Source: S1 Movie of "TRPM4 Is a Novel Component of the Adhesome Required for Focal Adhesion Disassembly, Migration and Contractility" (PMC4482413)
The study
The authors ask whether TRPM4, a calcium-activated channel that conducts monovalent cations, has a role in focal adhesions (cell-matrix attachment sites), cell migration and contractility. They use knockdown by shRNA and a channel inhibitor, mainly in mouse embryonic fibroblasts (MEFs).

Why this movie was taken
It is the control for the knockdown recordings. MEFs were cotransfected with a non-targeting scrambled shRNA and EGFP-Paxillin, a fluorescent focal adhesion protein, shown here in greyscale as a single panel. About 48 h after transfection the cells were moved to fibronectin-coated coverslips, serum-starved for 16 h, then stimulated with 5% serum in HBSS. Images were taken every 1 min for 30 min (30 frames); no clock is printed, and the exact delay between serum addition and the first frame is not given. Scale bar 10 µm (white bar, lower left).

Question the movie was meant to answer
How do the EGFP-Paxillin signal and the adhesions it marks behave over time in control cells after serum is added?

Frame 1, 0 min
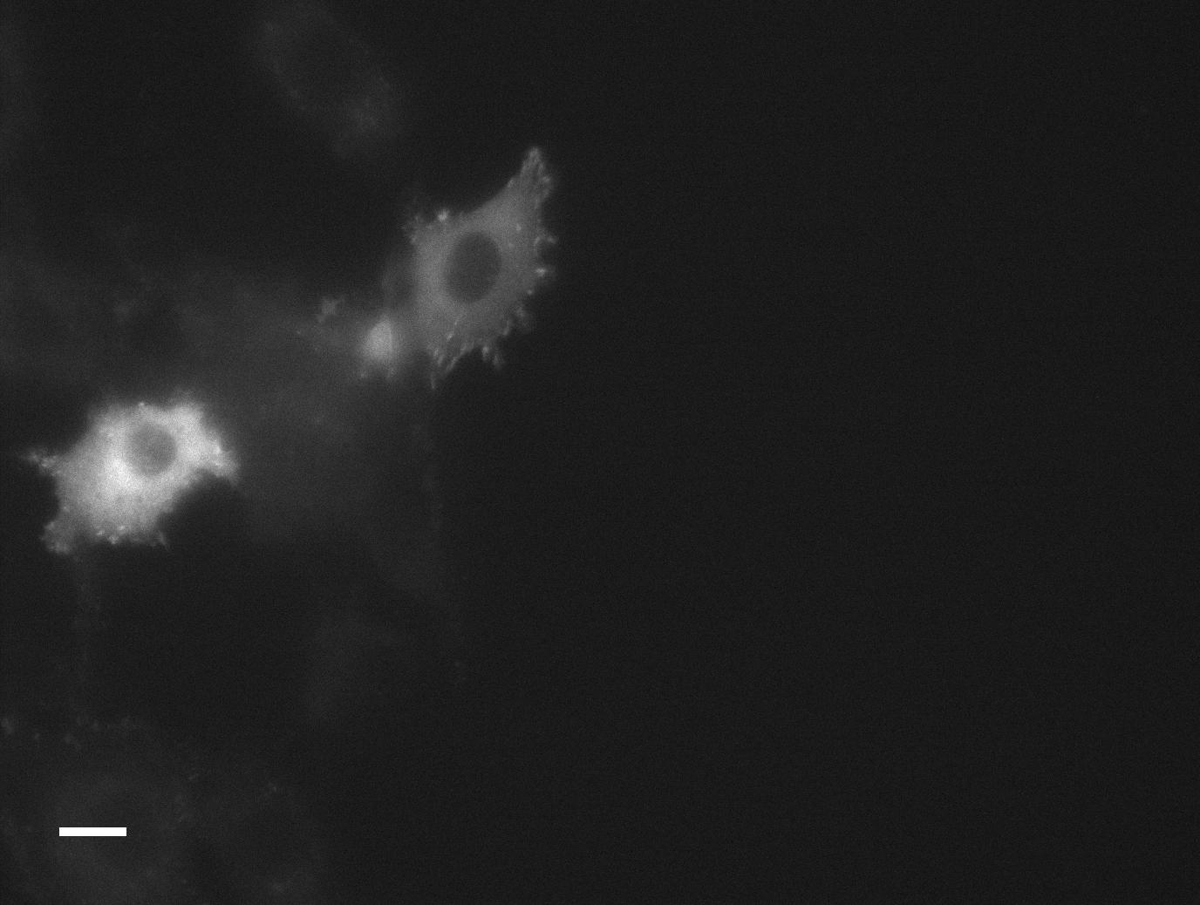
These fibroblasts hold onto fibronectin through integrins, whose cytoplasmic tails gather talin, paxillin, vinculin and FAK into focal adhesions that link the matrix to contractile actomyosin. Paxillin is a scaffold that exchanges between a soluble cytosolic pool and these sites, so EGFP-Paxillin reports both. Serum, through lysophosphatidic acid and growth factors, is known to activate Rho and Rac and raise calcium, driving contraction, protrusion and adhesion turnover. Calcium could also open TRPM4; the scrambled shRNA should leave that channel intact, so this movie sets the baseline for knockdown.

At this first time point, an unknown delay after serum, two strongly expressing cells are compact, only about 25–35 µm across, as starved cells might be. Most of their paxillin is diffuse in the cytoplasm and lower over the nucleus. The adhesions are short and confined to the margin: in the dimmer cell they form radial streaks along the lower edge and dots on the outer side and at the tapered tip, as expected where actin bundles pull inward. The brighter cell has similar spots, partly masked by its larger soluble pool. Faint neighbours probably express little reporter, and the small bright body between the two cells could be a cell fragment or part of a neighbour. Turnover cannot be judged yet.

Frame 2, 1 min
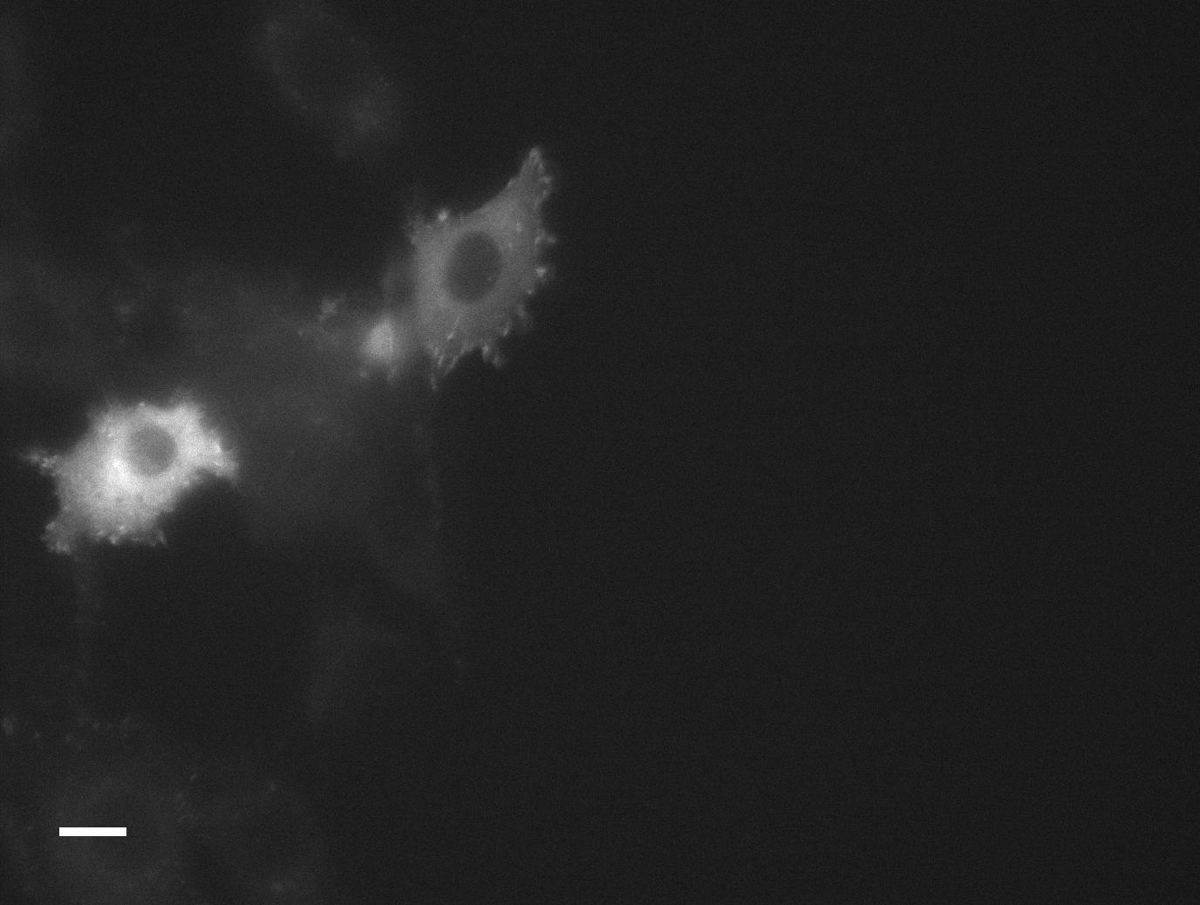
Over this first minute the adhesions hold. In the dimmer cell the same radial paxillin streaks along the lower edge, and the same dots on the outer side and at the tapered tip, stay where they were, and neither cell's margin clearly advances or retracts. The streaks look slightly crisper, but a small focus shift could do that, so I would not call it adhesion growth.

That fits what is known of focal adhesions elsewhere: individual paxillin molecules exchange with the cytosolic pool within seconds to a minute or so, while the whole structure usually takes several minutes or longer to assemble or dissolve. Stable streaks can therefore hide rapid molecular exchange, which this reporter cannot show without photobleaching. Any contraction or protrusion triggered by serum has either not yet moved these edges or is balanced by their grip on fibronectin. One minute is too short to tell.

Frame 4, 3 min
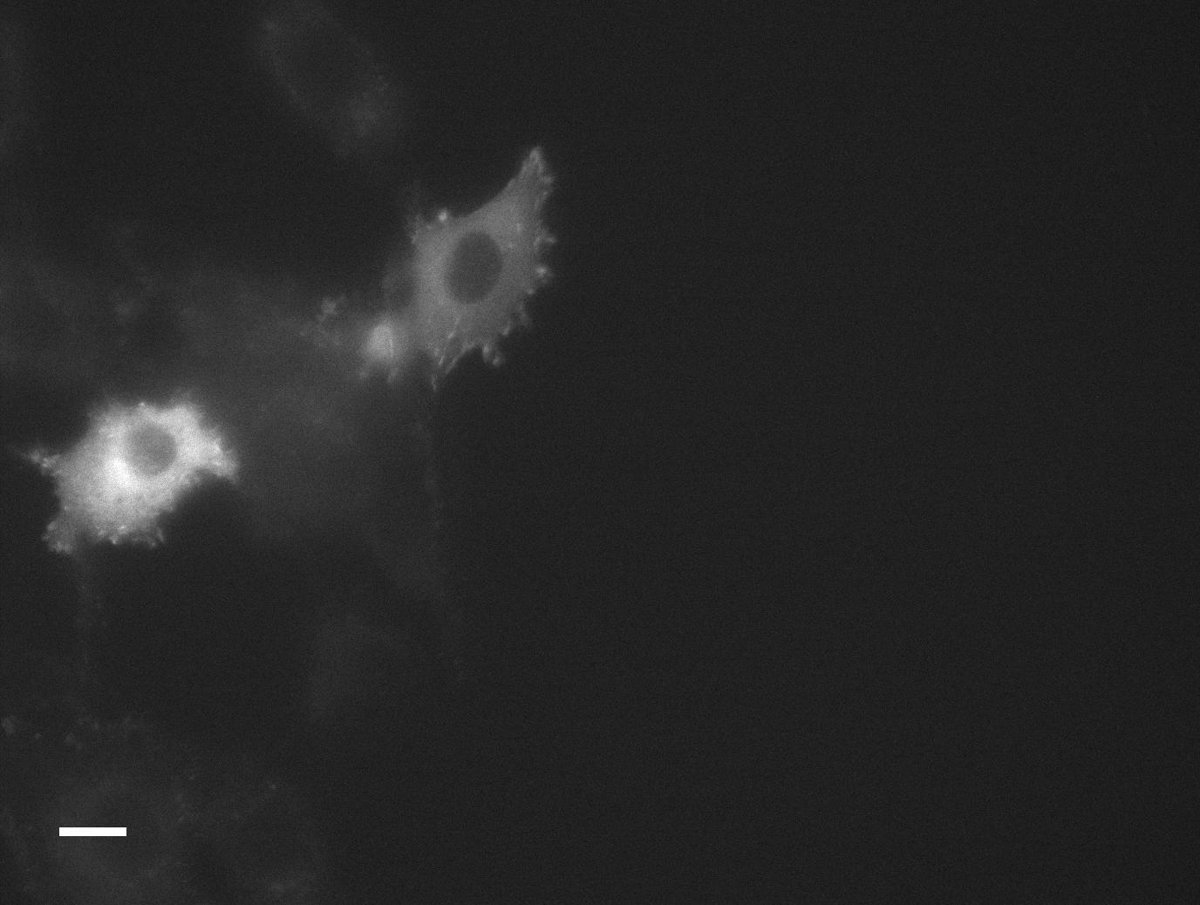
Both cells still hold their grip, and most adhesions neither slide nor disappear over these two minutes. In the dimmer cell the paxillin streaks along the lower edge keep their positions and inward-pointing orientation, and the dots at the outer side and tapered tip persist, while the brighter cell keeps its spiky outline. The exception is one small projection at the dimmer cell's lower edge. Its outer paxillin spot becomes rounder and stands out more from its surroundings, by about a third since 1 min, so this adhesion is probably recruiting paxillin; a local change in membrane height could contribute.

Adhesions that stay put for three minutes are probably bearing a steady load: actomyosin pulls inward while integrins bound to fibronectin resist. Serum may already have raised Rho activity and calcium without wholesale remodelling, or an early contraction may have preceded the recording. Neither signalling nor force is reported here, so unchanged paxillin does not rule out a change in tension.

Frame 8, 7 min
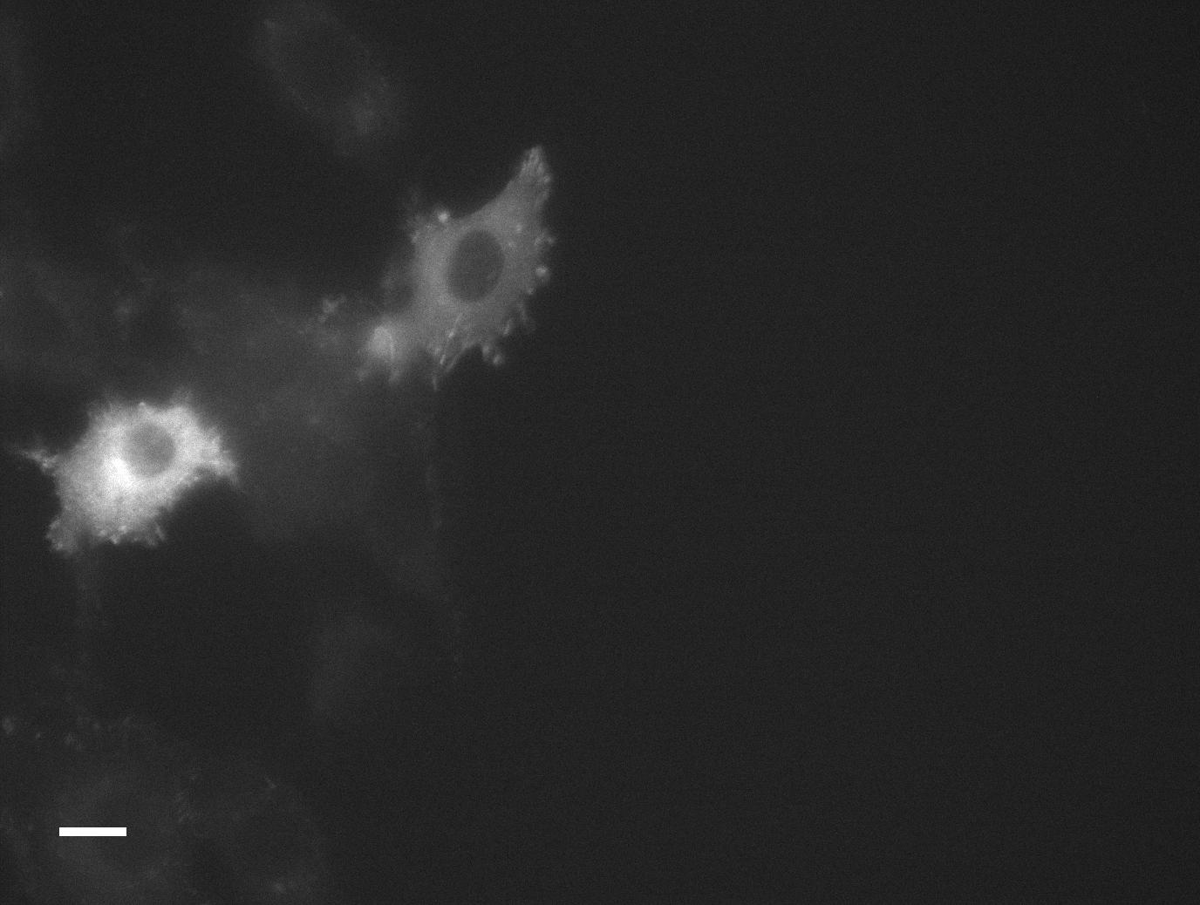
The control cells are still anchored, and by seven minutes serum has triggered neither bulk spreading nor detachment. In the dimmer cell, the streaks along the lower edge and the clusters at the tapered tip persist with the same inward orientation, displaced by no more than about a quarter of a micrometre. They stand out a little more from the cytoplasm, which could mean modest paxillin recruitment or slight thinning of the cell. The rounded projection noted at 3 min remains without advancing, so it is probably an adhesion-bearing spike rather than a growing ruffle or bleb. In the small bright body beside this cell, a curved paxillin streak begins to show as the diffuse signal around it starts to fall.

The brighter cell's thin outer process now appears finer, perhaps a filopodium or a retraction fibre becoming clearer. On the side facing its neighbour, its shoulder draws back by roughly half a micrometre, so contraction or thinning there slightly outweighs protrusion. Most of these adhesions therefore last at least seven minutes, as expected for tension-bearing sites, while the early response stays local.

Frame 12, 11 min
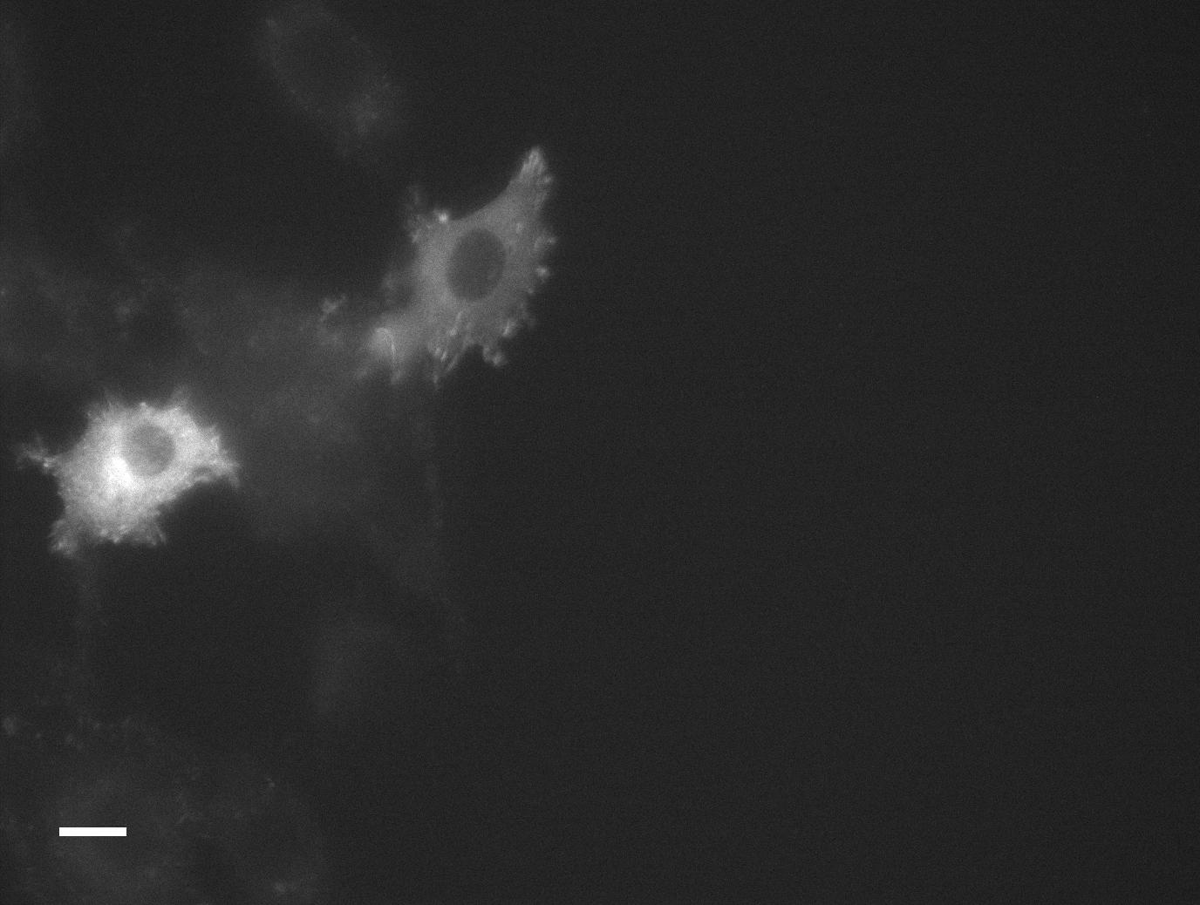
The dimmer cell now remodels its lower edge while it stays anchored. One streak of the lower group shifts inward by about 0.8 µm between 7 and 11 min, along its own axis, so this adhesion slides or treadmills toward the cell centre, probably as actomyosin pulls and the integrin grip partly yields. A nearby adhesion at the corner of the same edge gains paxillin strongly, nearly doubling its contrast against the cytoplasm; the flat signal elsewhere in the cell makes a focus or display change an unlikely cause. The rounded projection becomes more irregular, and the tip cluster holds.

In the small body beside this cell, diffuse paxillin keeps falling while the curved streak within it strengthens. A thick lobe that flattens would do this, leaving less cytosol above an adhesion or membrane fold.

The brighter cell's outer process has stopped extending, and its tip now looks shorter and more branched. In the lobe facing the neighbour, a thin rim of cytoplasm bridges a notch in the lower margin and leaves a dark gap behind it, a small local advance. Neither cell body has moved appreciably.

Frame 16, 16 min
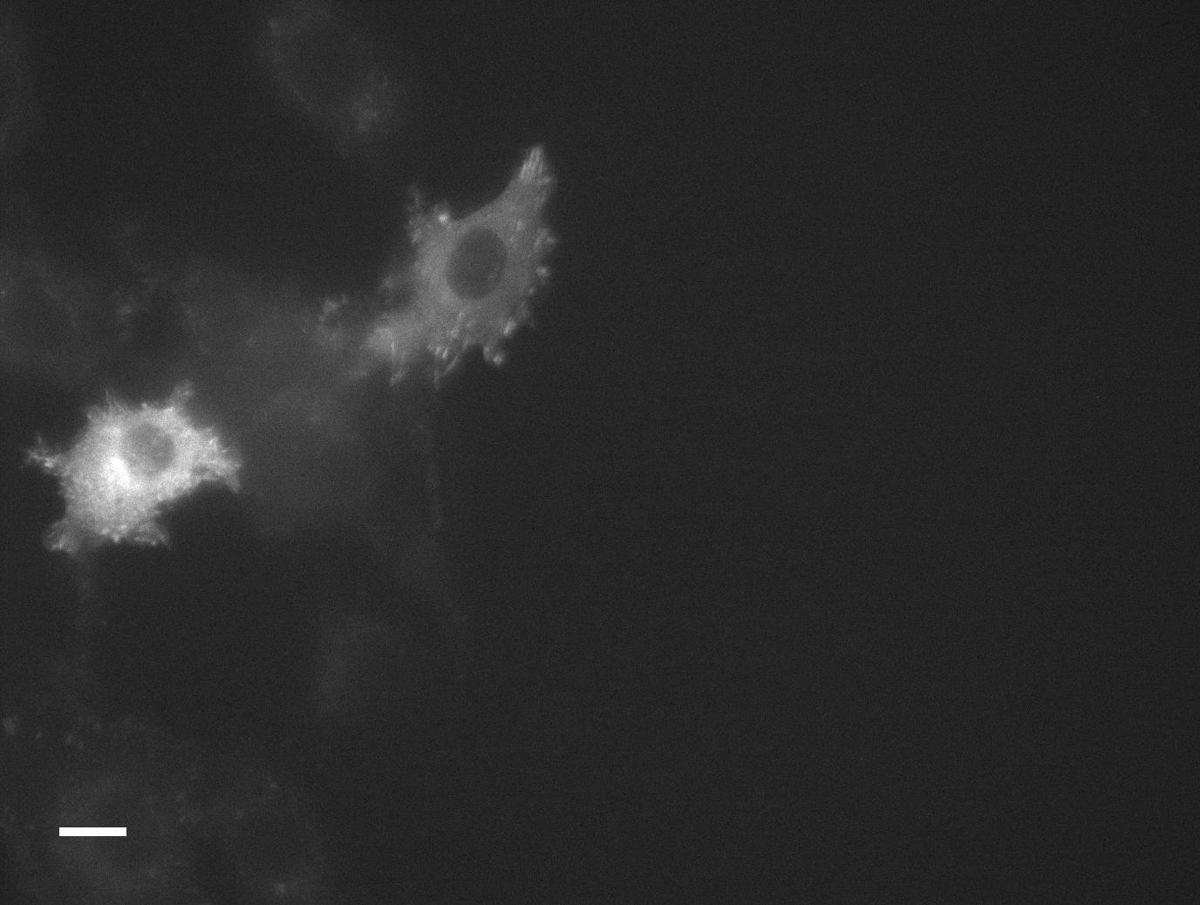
The brighter cell starts to spread locally, though not along its whole margin. Its short spike above the nucleus thickens into a small lobe by about 13 min and stays, and its lower corners spread slightly into fans; each gain is about a micrometre. The shoulder between the new lobe and the lobe facing its neighbour keeps drawing back at the same time, so protrusion and retraction sit side by side. Rac-driven actin assembly, a known serum response, probably pushes the lobes outward, while contraction or thinning explains the shoulder; neither actin nor force is labelled. Fine paxillin spots in the new areas could be new adhesions or older ones no longer masked by thick cytoplasm.

In the dimmer cell, the corner adhesion and the row at the lower edge keep gaining paxillin to about 14–16 min, and the inward shift of the sliding streak slows. The tip cluster persists. The small body beside the cell keeps losing its diffuse signal, and its streak now looks straighter and continuous with this cell's margin, which supports a flattening lobe of this cell over a fragment. This cell's nucleus also looks about 8% larger in outline than at 0 min, as expected if the cell is flattening.

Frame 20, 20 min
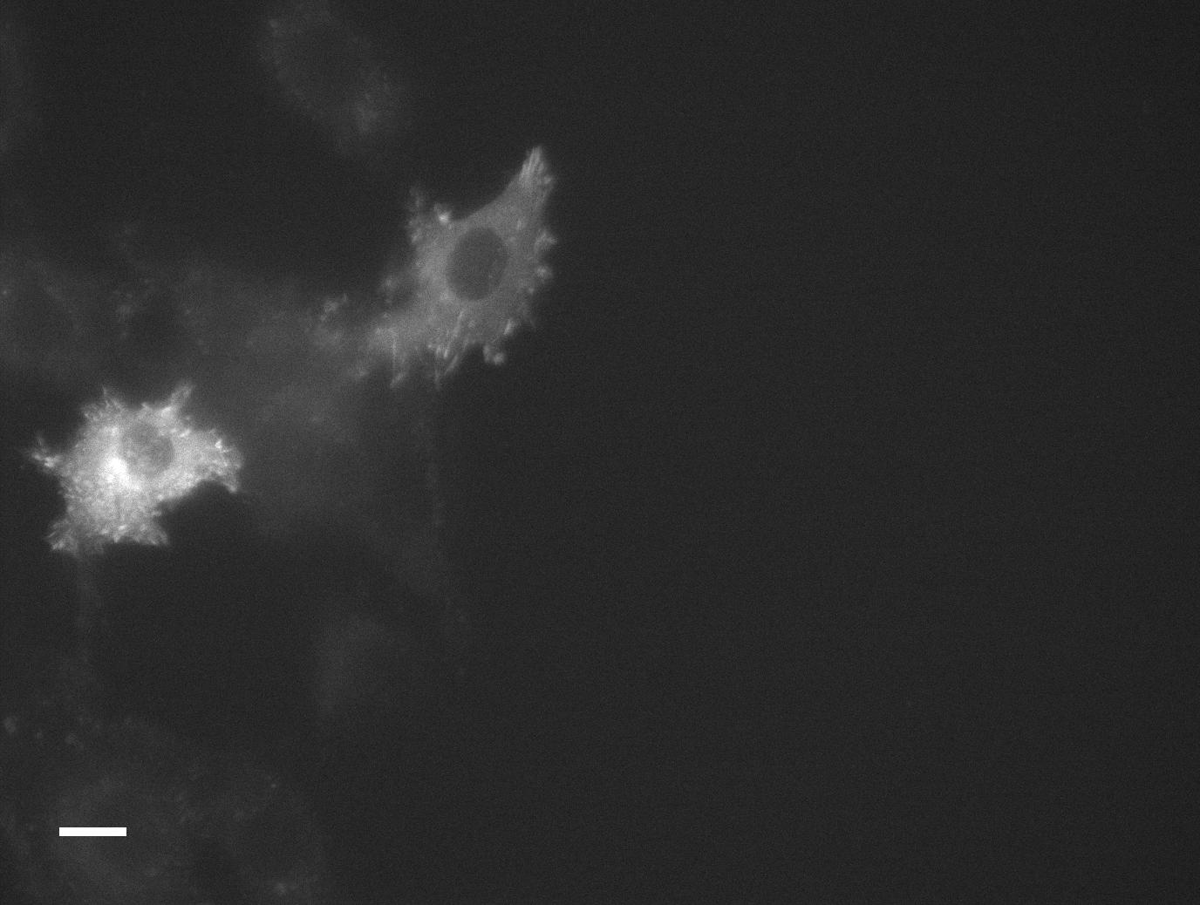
The brighter cell now resolves more of its paxillin into discrete adhesions, most clearly in the lobe facing its neighbour. Short streaks and spots there become progressively more distinct from about 17 min, while that lobe's outer edge advances by only a few tenths of a micrometre and the dark gap behind its lower rim fills in. The adjoining shoulder, which had been drawing back, stops after a total retreat of about 2 µm since the start, and bright spots mark it. Adhesions probably assemble or strengthen here as integrins engage fibronectin and actomyosin loads them. Part of the gain could be unmasking as the cell thins or the soluble reporter bleaches, but the patchy, streak-shaped signal argues against a simple focus change.

The dimmer cell keeps most of its lower streaks and its tip cluster, which brightens. The outermost streak at its lower corner is slowly weakening, while the streak in the flattening side lobe strengthens and its outer end advances. Neither cell migrates. The brighter cell's nucleus has begun to widen, which fits flattening; elsewhere, nuclear shape is known to follow cell spreading (PMC4177564).

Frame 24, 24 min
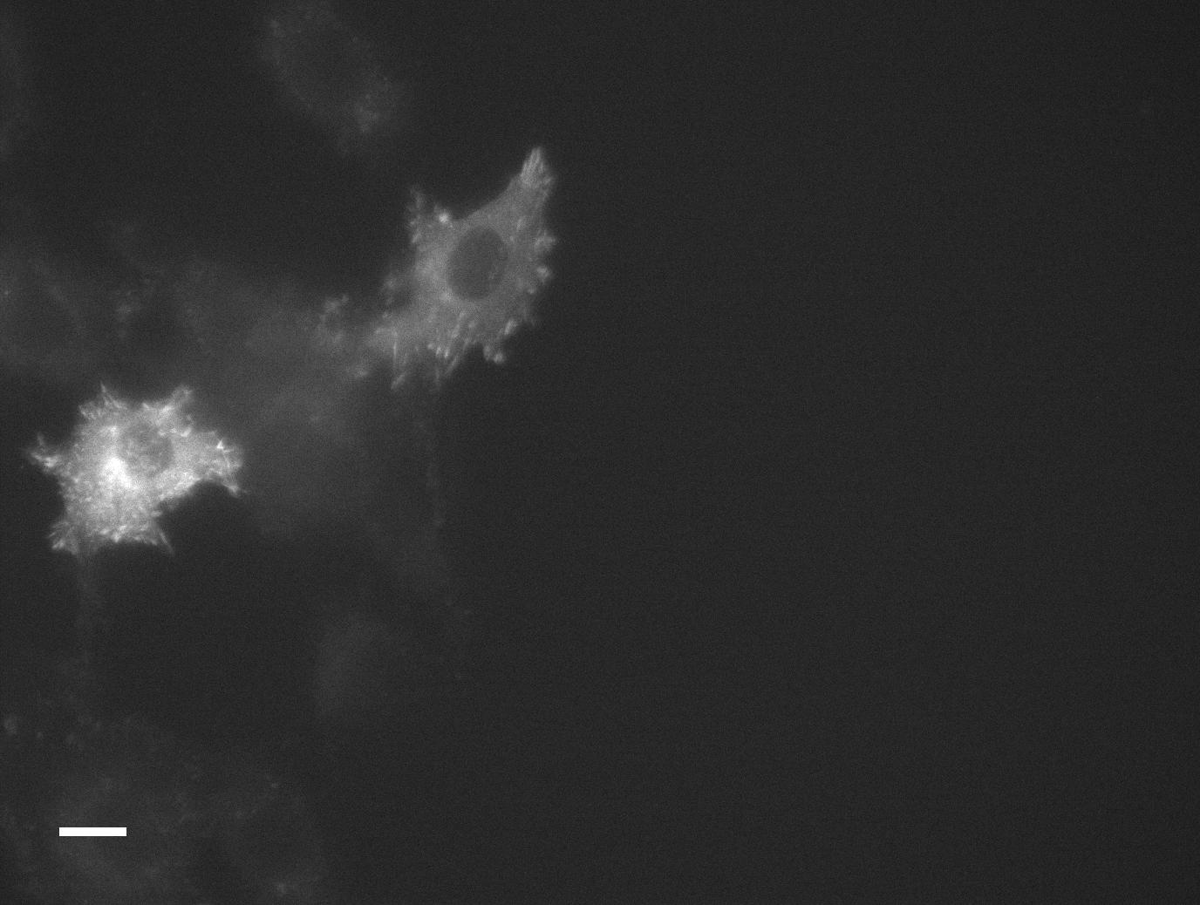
The brighter cell continues to remodel its edge locally. The lower corner nearest its neighbour, which had spread into a small fan, sharpens gradually into a spike, and by 24 min its tip reaches about 1 to 1.5 µm farther out. Actin polymerising in a narrow bundle probably pushes this tip forward while contraction keeps the adjoining margin taut. Pulling-in of the flanks alone would not move the tip outward.

Paxillin also stands out in more spots and short streaks along this cell's lower and upper edges and in the lobe facing its neighbour. The spots now speckle the area beneath the nucleus too, and the nuclear outline is less distinct and slightly wider. That fits adhesions strengthening under a flattening cell, though a focus shift toward the substrate would also favour ventral spots.

The dimmer cell keeps its main row of lower streaks and its tip cluster without clear sliding in this interval. Its outermost lower-corner streak continues to fade, so this adhesion is probably disassembling, unless the membrane there is lifting. Long-lived anchors therefore coexist with loss of at least one peripheral site, still without net migration.

